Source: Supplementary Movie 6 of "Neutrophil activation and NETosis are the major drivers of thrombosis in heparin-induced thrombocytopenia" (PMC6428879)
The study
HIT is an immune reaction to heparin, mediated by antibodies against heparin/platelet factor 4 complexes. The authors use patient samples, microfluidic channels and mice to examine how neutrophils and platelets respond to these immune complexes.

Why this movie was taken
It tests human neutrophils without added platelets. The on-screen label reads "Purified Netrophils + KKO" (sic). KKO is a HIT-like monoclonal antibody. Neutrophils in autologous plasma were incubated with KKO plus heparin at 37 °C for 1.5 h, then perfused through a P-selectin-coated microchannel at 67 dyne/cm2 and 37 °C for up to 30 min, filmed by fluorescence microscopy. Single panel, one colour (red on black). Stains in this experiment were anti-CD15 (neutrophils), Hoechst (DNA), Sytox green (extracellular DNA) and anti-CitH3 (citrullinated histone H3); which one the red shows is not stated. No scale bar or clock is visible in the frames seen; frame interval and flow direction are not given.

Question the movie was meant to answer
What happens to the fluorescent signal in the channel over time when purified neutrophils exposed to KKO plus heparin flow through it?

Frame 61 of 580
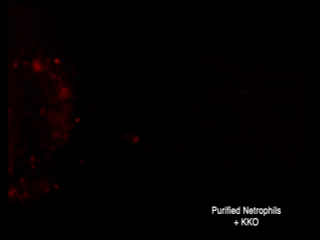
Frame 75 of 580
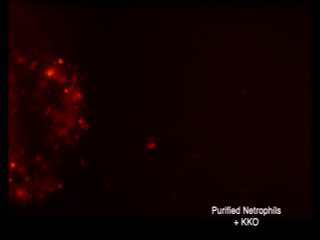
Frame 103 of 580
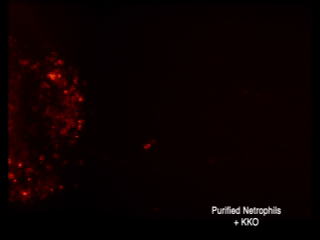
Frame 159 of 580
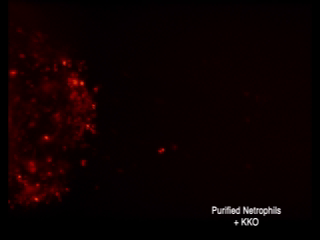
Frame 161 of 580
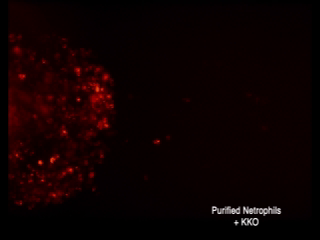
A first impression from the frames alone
An unseen, stretchable link seems to join the two parts: the partner swings from upstream to downstream, is pulled away, then partly recoils. Seen: the faint partner starts on the upstream side of the bright part, lies across the channel by about frame 75, and is downstream of it by 100. The gap between the two parts then widens to roughly twice its earlier size by 159. Within the unbroken run 161-182 it narrows again, and by 232-235 it widens slightly. Established: neutrophils under high shear form long membrane tethers, and extracellular DNA can also link cells elastically. Inference: two independent particles would not normally swing like a weathervane, stretch and then close up. An unlabelled or too-thin tether is therefore plausible, and it would be a strand-like link that the notes' 'no strand resolved' misses. This sharpens the notes' tether idea, because rotation, extension and shortening occur in one pair.

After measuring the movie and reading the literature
Two neighbouring bodies pivot, separate and partly close
In one pair of fluorescent bodies under flow (1 of 1 followed), a faint particle swings around a brighter clump, moves to about twice its starting distance and then comes part of the way back, as if leashed; the leash itself is not seen, and DNA is only its likeliest material.

What cannot be shown comes first. No dye shows the link, the DNA and neutrophil movies share no clock, no DNase or membrane-dye movie of a stretched pair exists here, and the flow through the cuts is unknown. All that follows concerns 1 pair in 1 movie.

The motion is real. Fits to both bodies show the faint part starting upstream of the bright part (149 deg), lying across the flow at frames 76-79 (95-89 deg), and downstream at 100 (43 deg) and 157 (14 deg). The gap is 6.4-7.1 px in the first swing, reaches 13.6 px at 157, then falls smoothly from 12.0 to 9.3 px over 160-187 before creeping to 10.7. The bright part's axis turns about 30 deg while its partner swings about 106 deg, so the clump is not simply rotating. Far dots barely move. The parts' steps agree closely in two later blocks (0.84-0.99) but are opposed in 61-73 (-0.84, -0.74). Pictures are mostly held for three frames, and the last stretch and first return cross cuts; the 160-187 closing does not.

Movie 5, labelled DNA, probably shows the same field mirrored: its far DNA blobs match Movie 6's isolated dots (0.57, against 0.20-0.30 in three other orientations). This is my inference, with no unrelated-movie null. It shows knotted DNA strands along the flow. After frame 160 the faint part lies within about 2-3 px of a knot and the bright part beside that strand. Against this, the pair is 3-11 px off the strand earlier, no DNA bridge joins the matching dot to the partner, and the knots drift the other way with only a few percent change in spacing.

I accept mechanical coupling (about 80%): DNA strand 45%, membrane tether 20%, shared sheet 15%. Elastic recoil is untested; displacement and separation change sign of correlation (+0.88, then -0.74), and tilt or flow changes could contribute.

The paper reports DNA webs and shows strands in Fig. 4c and Movie 5, but not, in what I read, this pair. Reversible shear stretching of heparin-DNA polymers is published (PMC6892814), as are swinging membrane tethers on P-selectin (PMC4928115). What is left is a single example of a known kind. Simultaneous CD15, Sytox and membrane imaging, with DNase added while a pair is apart, would decide it.

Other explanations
- Membrane tether or sling between neutrophils: about 20%. For: load-bearing, extensible and known on P-selectin (PMC4928115). Untested here: no membrane dye.
- Both bodies attached to one deforming DNA/fibrin sheet without a private link: about 15%. Explains common motion and slow shape change; not separable from a strand here.
- Two independent rolling or arrested cells: about 10%. For: opposite steps in 61-73. Against: step correlations 0.84-0.99 in the two clean later blocks, and the smooth closing.
- Changing tilt out of the plane, altered flow or splices producing the apparent length changes: about 10% as the main cause, more as a contributor. Tilt was not measurable.
- Stage drift: rejected by the far dots. Rigid doublet rotation: rejected for the swing. Particle swap: not supported; B's flux is about 500-1,300 except up to 1,970 in the brighter frames 64-73.

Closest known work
Nearest, opened in passages: PMC6892814. SYTOX+ heparin/cell-free-DNA polymers in flowing blood elongate with shear and return to near baseline without shear (n = 12 polymers over two cycles). Same: reversible stretching of a heparin-associated DNA material. Differs: on platelet aggregates, flow varied on purpose, no neutrophil pair. Left as new: at most one pair of bodies in a HIT-like neutrophil assay that pivots, separates and partly closes, with the link unseen.
- PMC4928115 (opened in passages): neutrophils on P-selectin form load-bearing tethers and slings that swing downstream. Same substrate and weathervane-like motion; membrane, cell to wall.
- PMC9800590 (opened in passages): neutrophil DNA fibres under flow and occlusion; no tracked stretch or recoil in those passages.
- PMC9441824 (opened in passages): VITT thrombi with NETs in a similar flow assay; no link mechanics in those passages.
- PMC8230032 (abstract only): review of neutrophil tethers.

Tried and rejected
- Signal in the Movie 6 gap: none at 160-172; the weak mid-gap signal in other blocks fits overlapping blur or passing objects.
- Stage drift: rejected. Rigid clump rotation: rejected.
- Whole-field registration with Movie 3 as a null: no output, replaced by a smaller far-dot test without an unrelated-movie null.
- Matching the pair to one DNA strand throughout: failed before 160.
- Matching Movie 5 knot motion to the pair before 160: failed; opposite drift and only a few percent change in spacing.
- A constant elastic sign between displacement and separation: failed (+0.88 then -0.74).
- Common motion in every block: failed in 61-73 (-0.84, -0.74).

